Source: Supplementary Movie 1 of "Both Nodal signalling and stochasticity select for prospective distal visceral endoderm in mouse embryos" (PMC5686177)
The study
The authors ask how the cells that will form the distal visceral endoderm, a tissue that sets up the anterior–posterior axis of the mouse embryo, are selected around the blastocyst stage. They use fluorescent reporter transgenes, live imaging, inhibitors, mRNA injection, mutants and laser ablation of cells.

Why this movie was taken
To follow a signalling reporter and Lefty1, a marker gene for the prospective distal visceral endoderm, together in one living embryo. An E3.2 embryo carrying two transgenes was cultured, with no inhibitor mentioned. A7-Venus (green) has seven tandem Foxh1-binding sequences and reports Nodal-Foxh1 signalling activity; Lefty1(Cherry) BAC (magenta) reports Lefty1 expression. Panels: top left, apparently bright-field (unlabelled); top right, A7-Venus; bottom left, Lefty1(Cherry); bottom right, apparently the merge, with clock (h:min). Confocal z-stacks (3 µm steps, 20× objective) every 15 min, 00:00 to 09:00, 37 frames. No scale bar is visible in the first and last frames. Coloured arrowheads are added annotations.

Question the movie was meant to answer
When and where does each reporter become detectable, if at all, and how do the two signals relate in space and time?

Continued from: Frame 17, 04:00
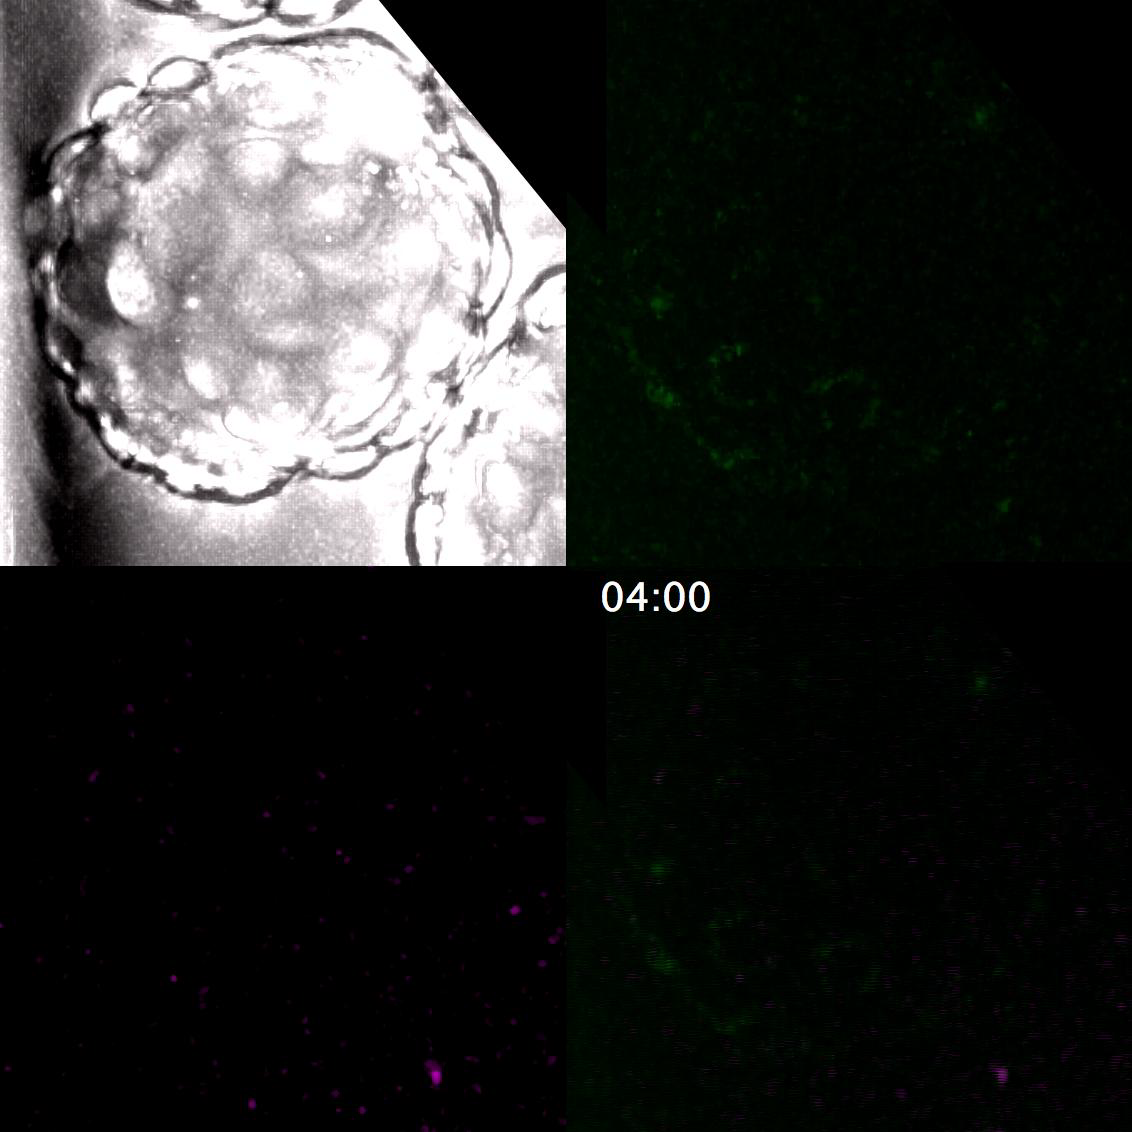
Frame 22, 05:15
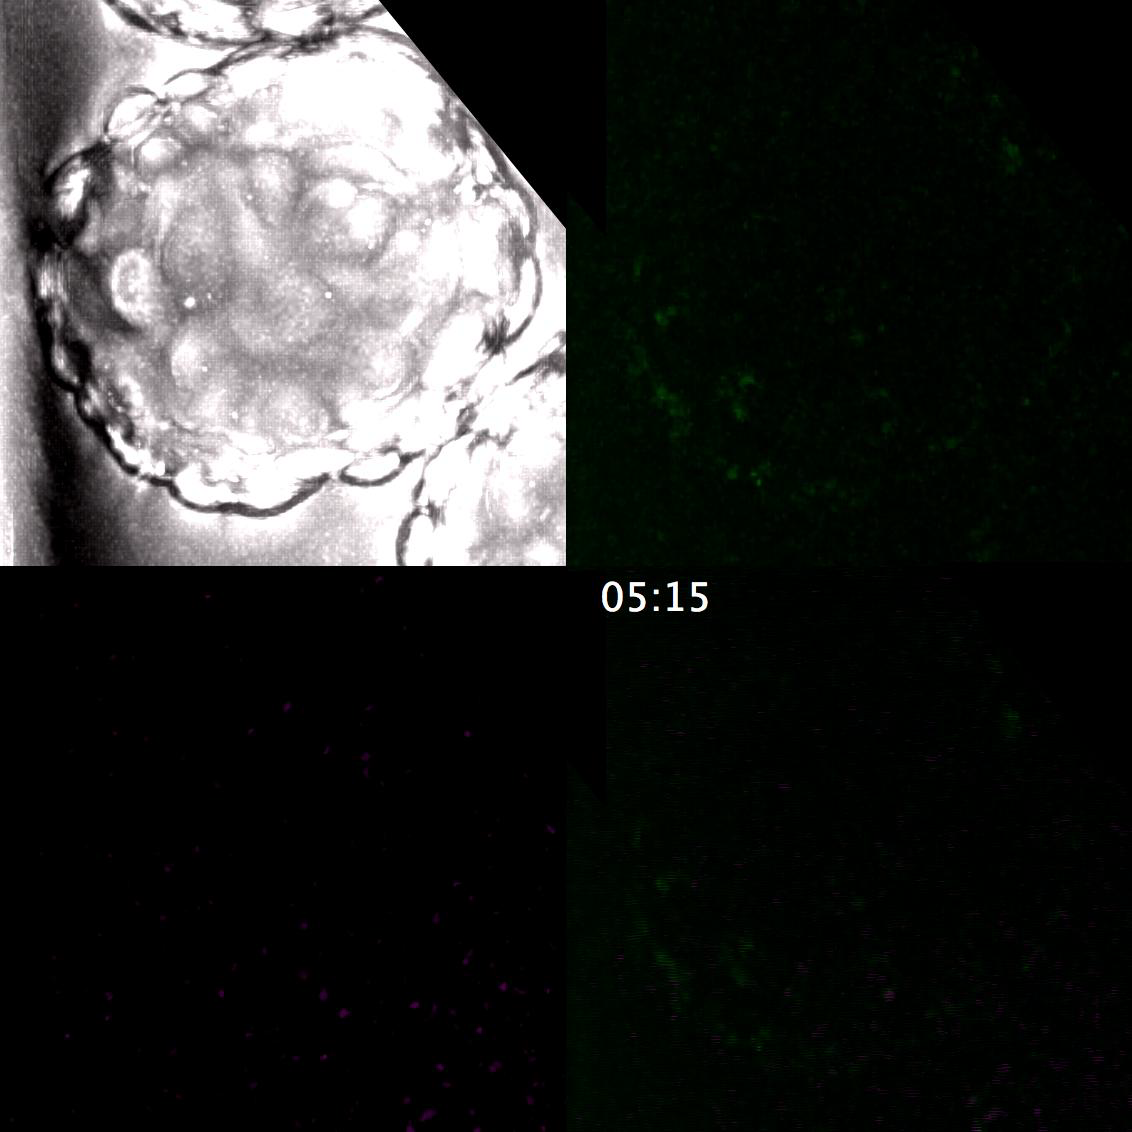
No cell has accumulated enough A7-Venus to show Foxh1-dependent transcription securely, and the weak candidate sites do not build up. The arc on the side away from the neighbouring embryo stays at about the same level, gathering into clumps just inside it. The deeper partial loop seen at 04:00 is clearest at 04:45, then breaks up and dims by 05:15. Its recurrence in nearly the same place favours a real structure over noise, but the fading lies within earlier flicker and does not show that Nodal signalling fell. The compact Venus focus near the opposite rim also returns, at 04:15 and 04:45, then fades, so it was not a single-time-point event; its small size still fits debris at least as well as a cell.

Lefty1(Cherry) still marks no cell here. The neighbour's spot overlaps Venus until about 04:45, then both fade by 05:15. A tiny spot glowing in both channels and then disappearing is more like autofluorescent material than a co-expressing cell.

The blastocyst widens by roughly 6%, fastest between 04:15 and 04:30. The wall beside the Venus arc barely moves while the opposite wall moves outward. Several inner profiles persist from 04:30, so later widening is unlikely to be only a focus change; continued fluid pumping by trophectoderm is the likely cause.

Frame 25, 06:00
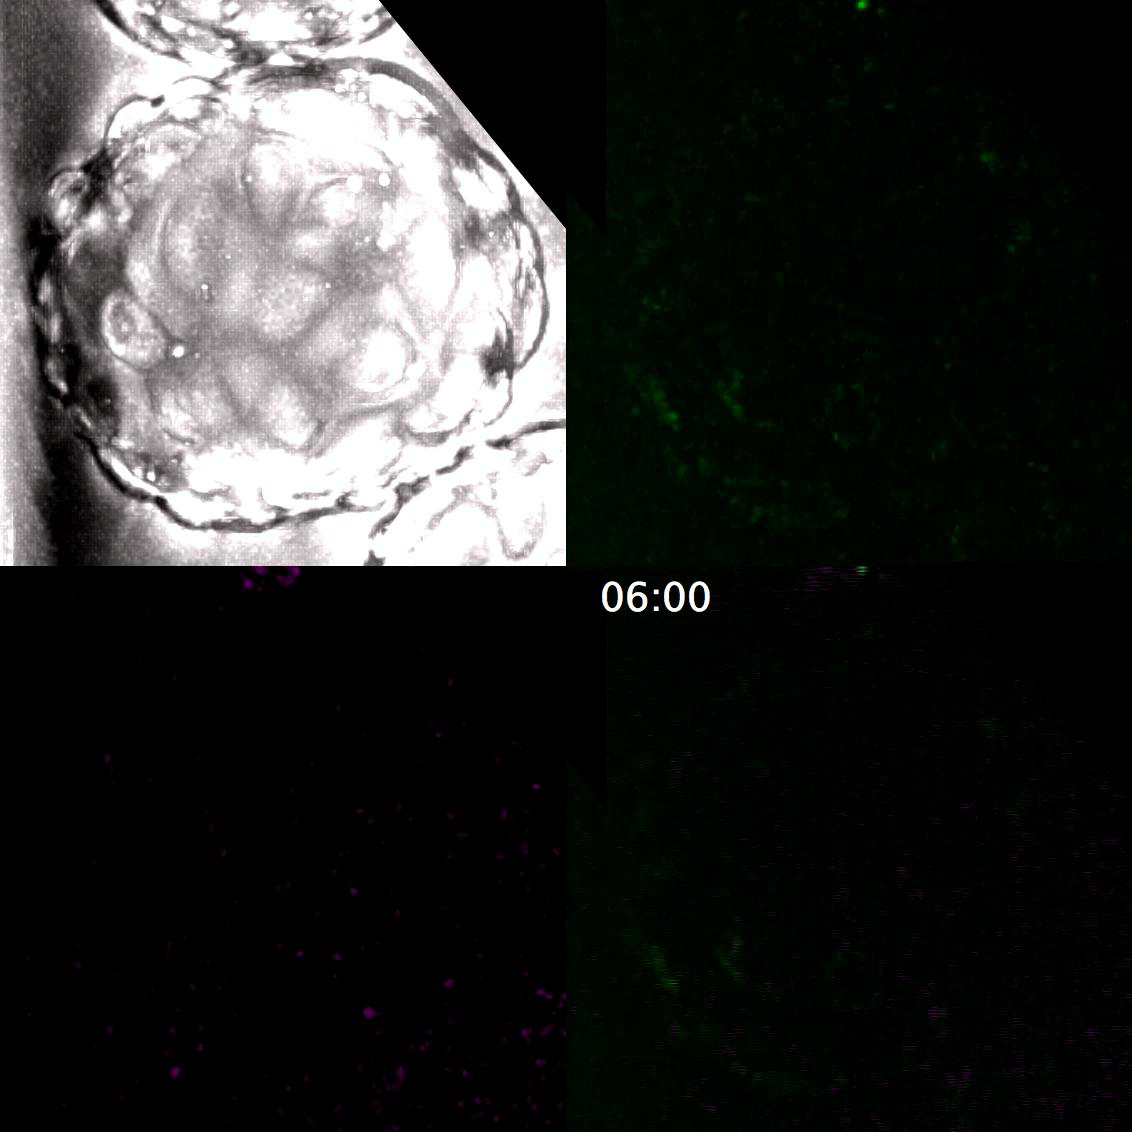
The central blastocyst still has no cell that convincingly reports Foxh1-dependent transcription. A7-Venus again marks a patch at the rim away from the first neighbour and another just inside it, most distinctly at 05:30 and with no net gain by 06:00, which neither strengthens nor removes the possibility of weak activity. A faint new loop lies deeper, but has appeared only once, so it is not secure evidence of an active cell.

A Lefty1(Cherry) signal larger than the usual specks appears in a second embryo, touching the opposite side from the earlier neighbour. A spot at 05:45 becomes a ragged cluster by 06:00, and a bright Venus spot coincides with one fragment of it. Both reporters may be on there, but debris that glows in both channels would look the same at this cut-off edge. That embryo is moving into view, so this does not date Lefty1 onset. No cell in the central embryo is Lefty1(Cherry)-positive.

The central blastocyst keeps its size and shifts away from the second embryo, by about 6% of its width at their contact, so it is probably being pushed. Inner profiles and a granule near the Venus side slide along the rim farther than the outer wall moves, while central ones barely move, so cells may be rearranging, although partial roll could do the same.

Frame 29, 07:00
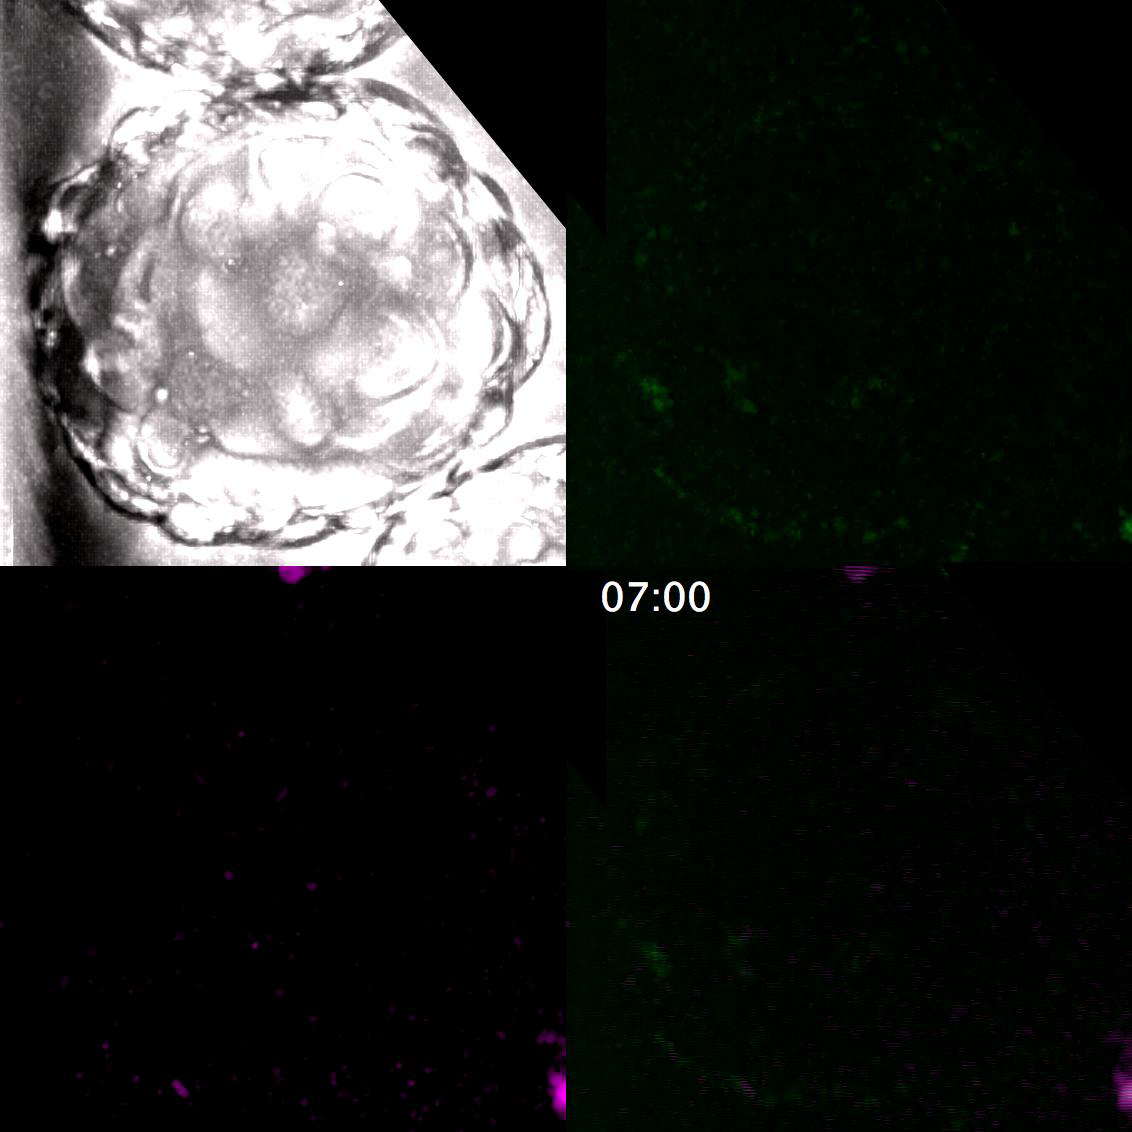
Lefty1 is now probably active in the first neighbour. Lefty1(Cherry) appears at its field-cut edge by 06:15, strengthens sharply by 06:30 and persists as a cell-sized patch. A7-Venus is faint at the same site at 06:30 and clear from 06:45, overlapping in the merge. Cherry showing first need not mean Lefty1 preceded Foxh1 activity, because detectability differs and cells may be coming into view; debris glowing in both channels is also possible.

In the second embryo, Cherry condenses from a cluster into a compact patch. The Venus spot touches or overlaps the cluster's edge at 06:15–06:30, then lies apart from it at 06:45 and is gone by 07:00, so the two may be separate structures.

In the central blastocyst, Foxh1-dependent transcription remains unproven. Venus patches recur at the rim and just inside, with a more continuous arc from 06:45, and patches near the deeper loop of 06:00 return at 07:00. However, haze rises over the whole field at 07:00, inside and outside the embryo, so these gains need not be biological. One Cherry fleck meets the Venus arc at 07:00, too isolated to call Lefty1 expression.

The blastocyst does not enlarge. Granules and profiles near its Venus side keep sliding along the rim while central ones do not follow, consistent with rearrangement or partial roll.

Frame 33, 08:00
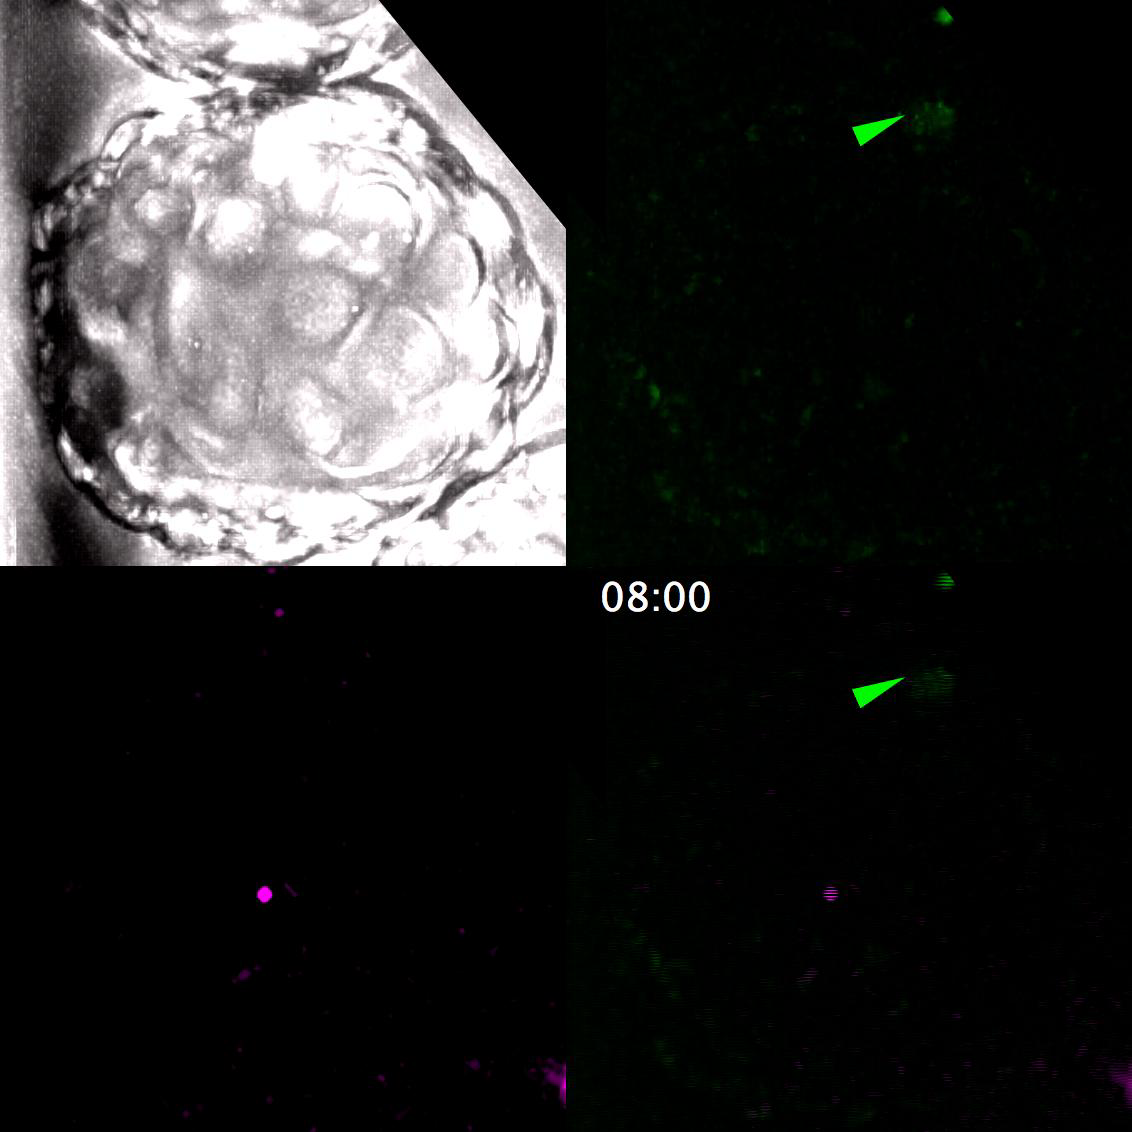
One cell in this embryo now reports Foxh1-dependent transcription convincingly. A7-Venus collects just inside the outer layer, on the side facing the second embryo: faint and elongated at 07:15–07:30, a compact, cell-like disc by 07:45, about twenty times the haze of the embryo's centre, and little changed at 08:00. Nodal-Smad2/3 activity probably began before 07:15, since Venus needs time to accumulate. Why this cell leads is unclear; it may receive more Nodal or have more co-receptor. Its depth, and so its lineage, is unresolved.

No Lefty1(Cherry) matches it, so Venus is detectable first here. The intense Cherry dot deep in the embryo at 08:00 appears suddenly, is small and lacks Venus, so it is probably debris. A similar lone dot appears for one time point in an embryo treated with a Nodal-receptor inhibitor in the same study.

This coherent signal differs from the older, broken Venus arc on the opposite side, which does not grow with it while haze falls across the field. That contrast makes autofluorescence the better reading of the arc. The second embryo's Cherry patch is gone by 07:15, perhaps out of view; a bright Venus spot without Cherry is clear there at 08:00. The first neighbour's Cherry persists but is smaller at 08:00. The central blastocyst enlarges by only about 2%.

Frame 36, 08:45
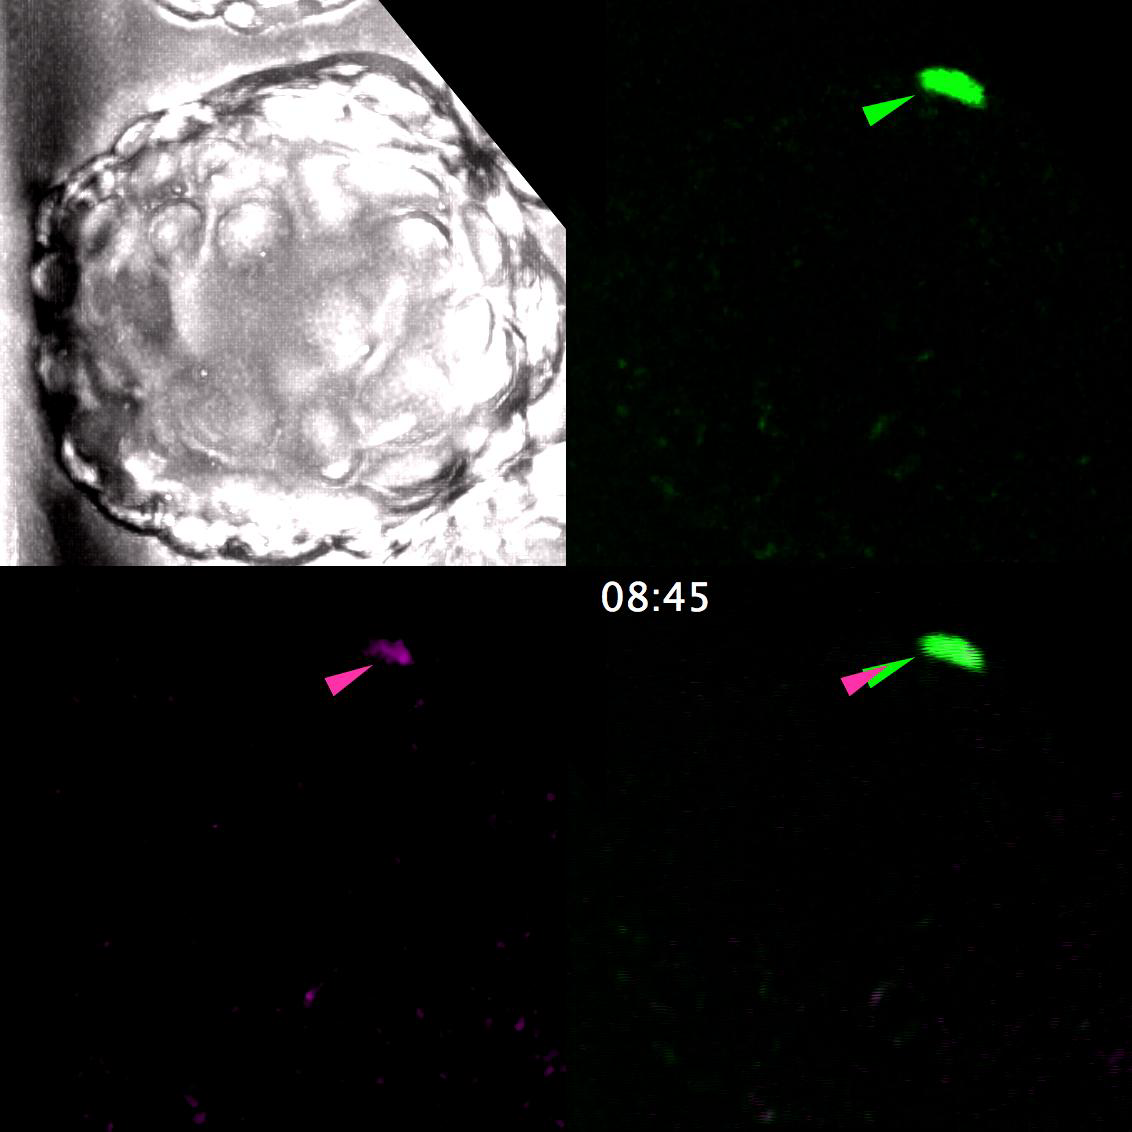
Lefty1 is now probably on in the cell that already reported Foxh1-dependent transcription. That cell's A7-Venus makes its steepest step between 08:00 and 08:15, more than fourfold on the display, then fills in and approaches saturation by 08:45, while its disc-like signal becomes a compact band lying along the outer layer. Lefty1(Cherry) is still absent at 08:15, appears within this band at 08:30 and spreads through more of it by 08:45. It thus follows the first Venus by about 75 minutes, but the steep Venus step by only about 15. The order fits Nodal-Smad2/3-Foxh1 activity driving Lefty1, but different maturation or detection could also produce it. The steep step may include Nodal's known Foxh1-dependent self-amplification; because shape and brightness change together, the cell turning or moving into better view is just as likely. Its lineage remains unresolved, and the elongation could be flattening or roll.

The blastocyst enlarges by about 3–4%, mostly between 08:15 and 08:30, and extends on this side; the cell moves outward with the rim, and the second embryo separates by 08:45.

The isolated Cherry dot vanished by 08:15, supporting debris. The first neighbour's Cherry, after about two hours at its field-cut edge, shrinks to specks by 08:45. Movement out of view is likelier than loss of the protein that fast, but Lefty1 expression there stays unconfirmed.

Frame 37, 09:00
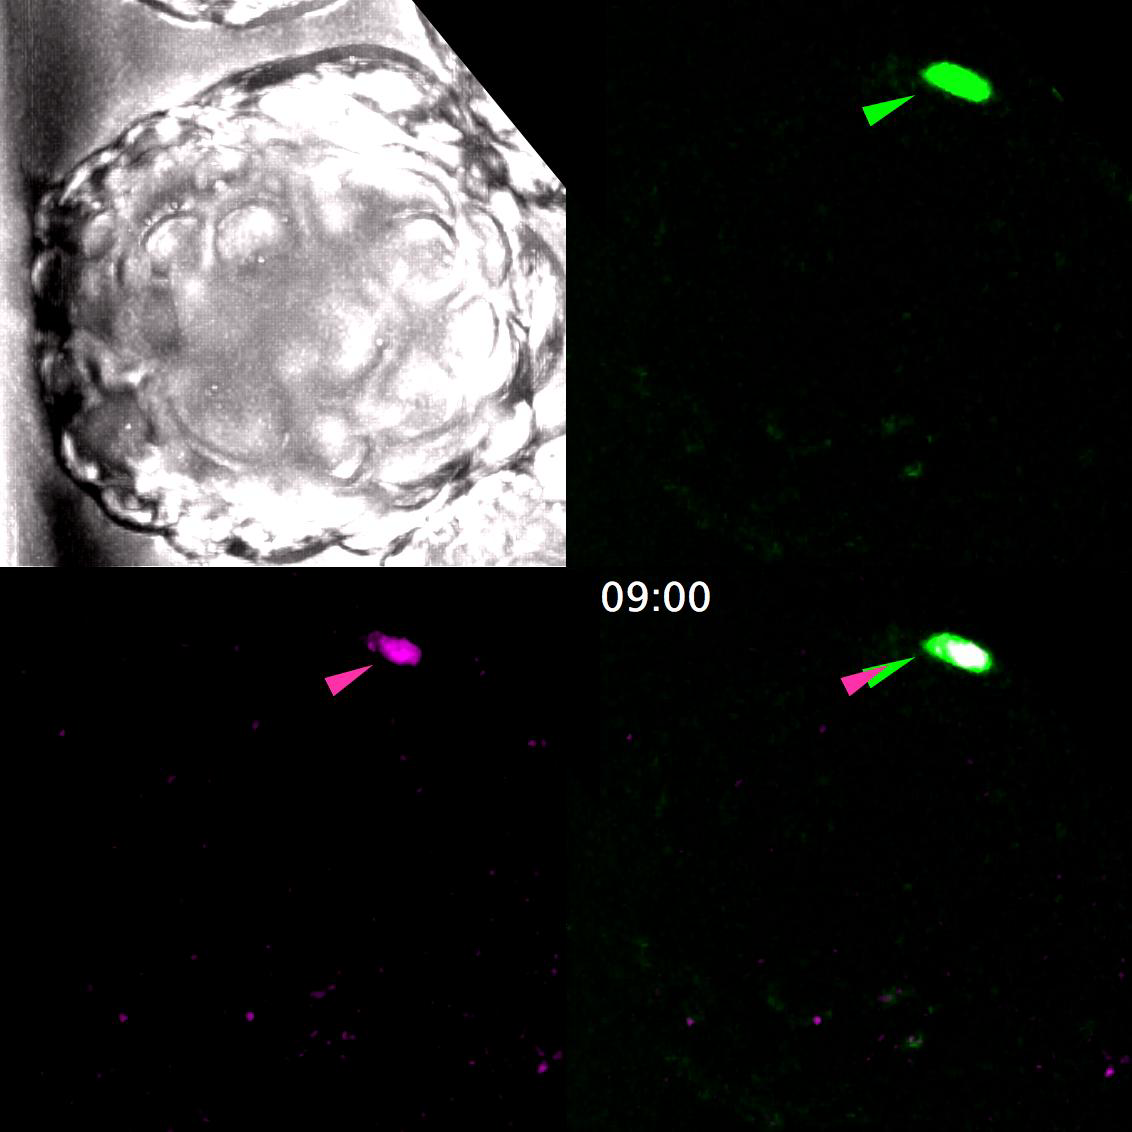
The Foxh1-reporting cell is now accumulating Lefty1 reporter fast. Lefty1(Cherry), dim and ragged at 08:45, becomes a bright, nearly filled patch by 09:00, more than doubling its mean signal while the A7-Venus ellipse grows only about a tenth in area. It lies within that ellipse but is strongest toward one end. Venus fills in more evenly; over half of it is saturated, so a further rise cannot be judged. Ongoing Lefty1 transcription plus maturation of Cherry made earlier would explain the gain. Bleed-through of Venus is unlikely to explain it: at 08:15 the same cell was already bright in Venus with no Cherry, and the Cherry peak is offset now.

By the end, one cell clearly carries both signals, Venus leading Cherry by about 75 minutes. That fits Nodal-Foxh1 activity inducing Lefty1, but order alone does not prove it. A faint, speckled Venus patch, without Cherry, is newly visible right beside it at 09:00, about as bright as the reporting cell was at 07:15. It may be a second cell starting, but one time point cannot establish this. Elsewhere, Cherry remains changing specks and Venus weak haze, so activation looks local, not embryo-wide. Secreted Lefty1 could restrain neighbours, but this is untested here.

The rim beside the cell extends only slightly. The cell's lineage, and whether it becomes DVE, remain unresolved.

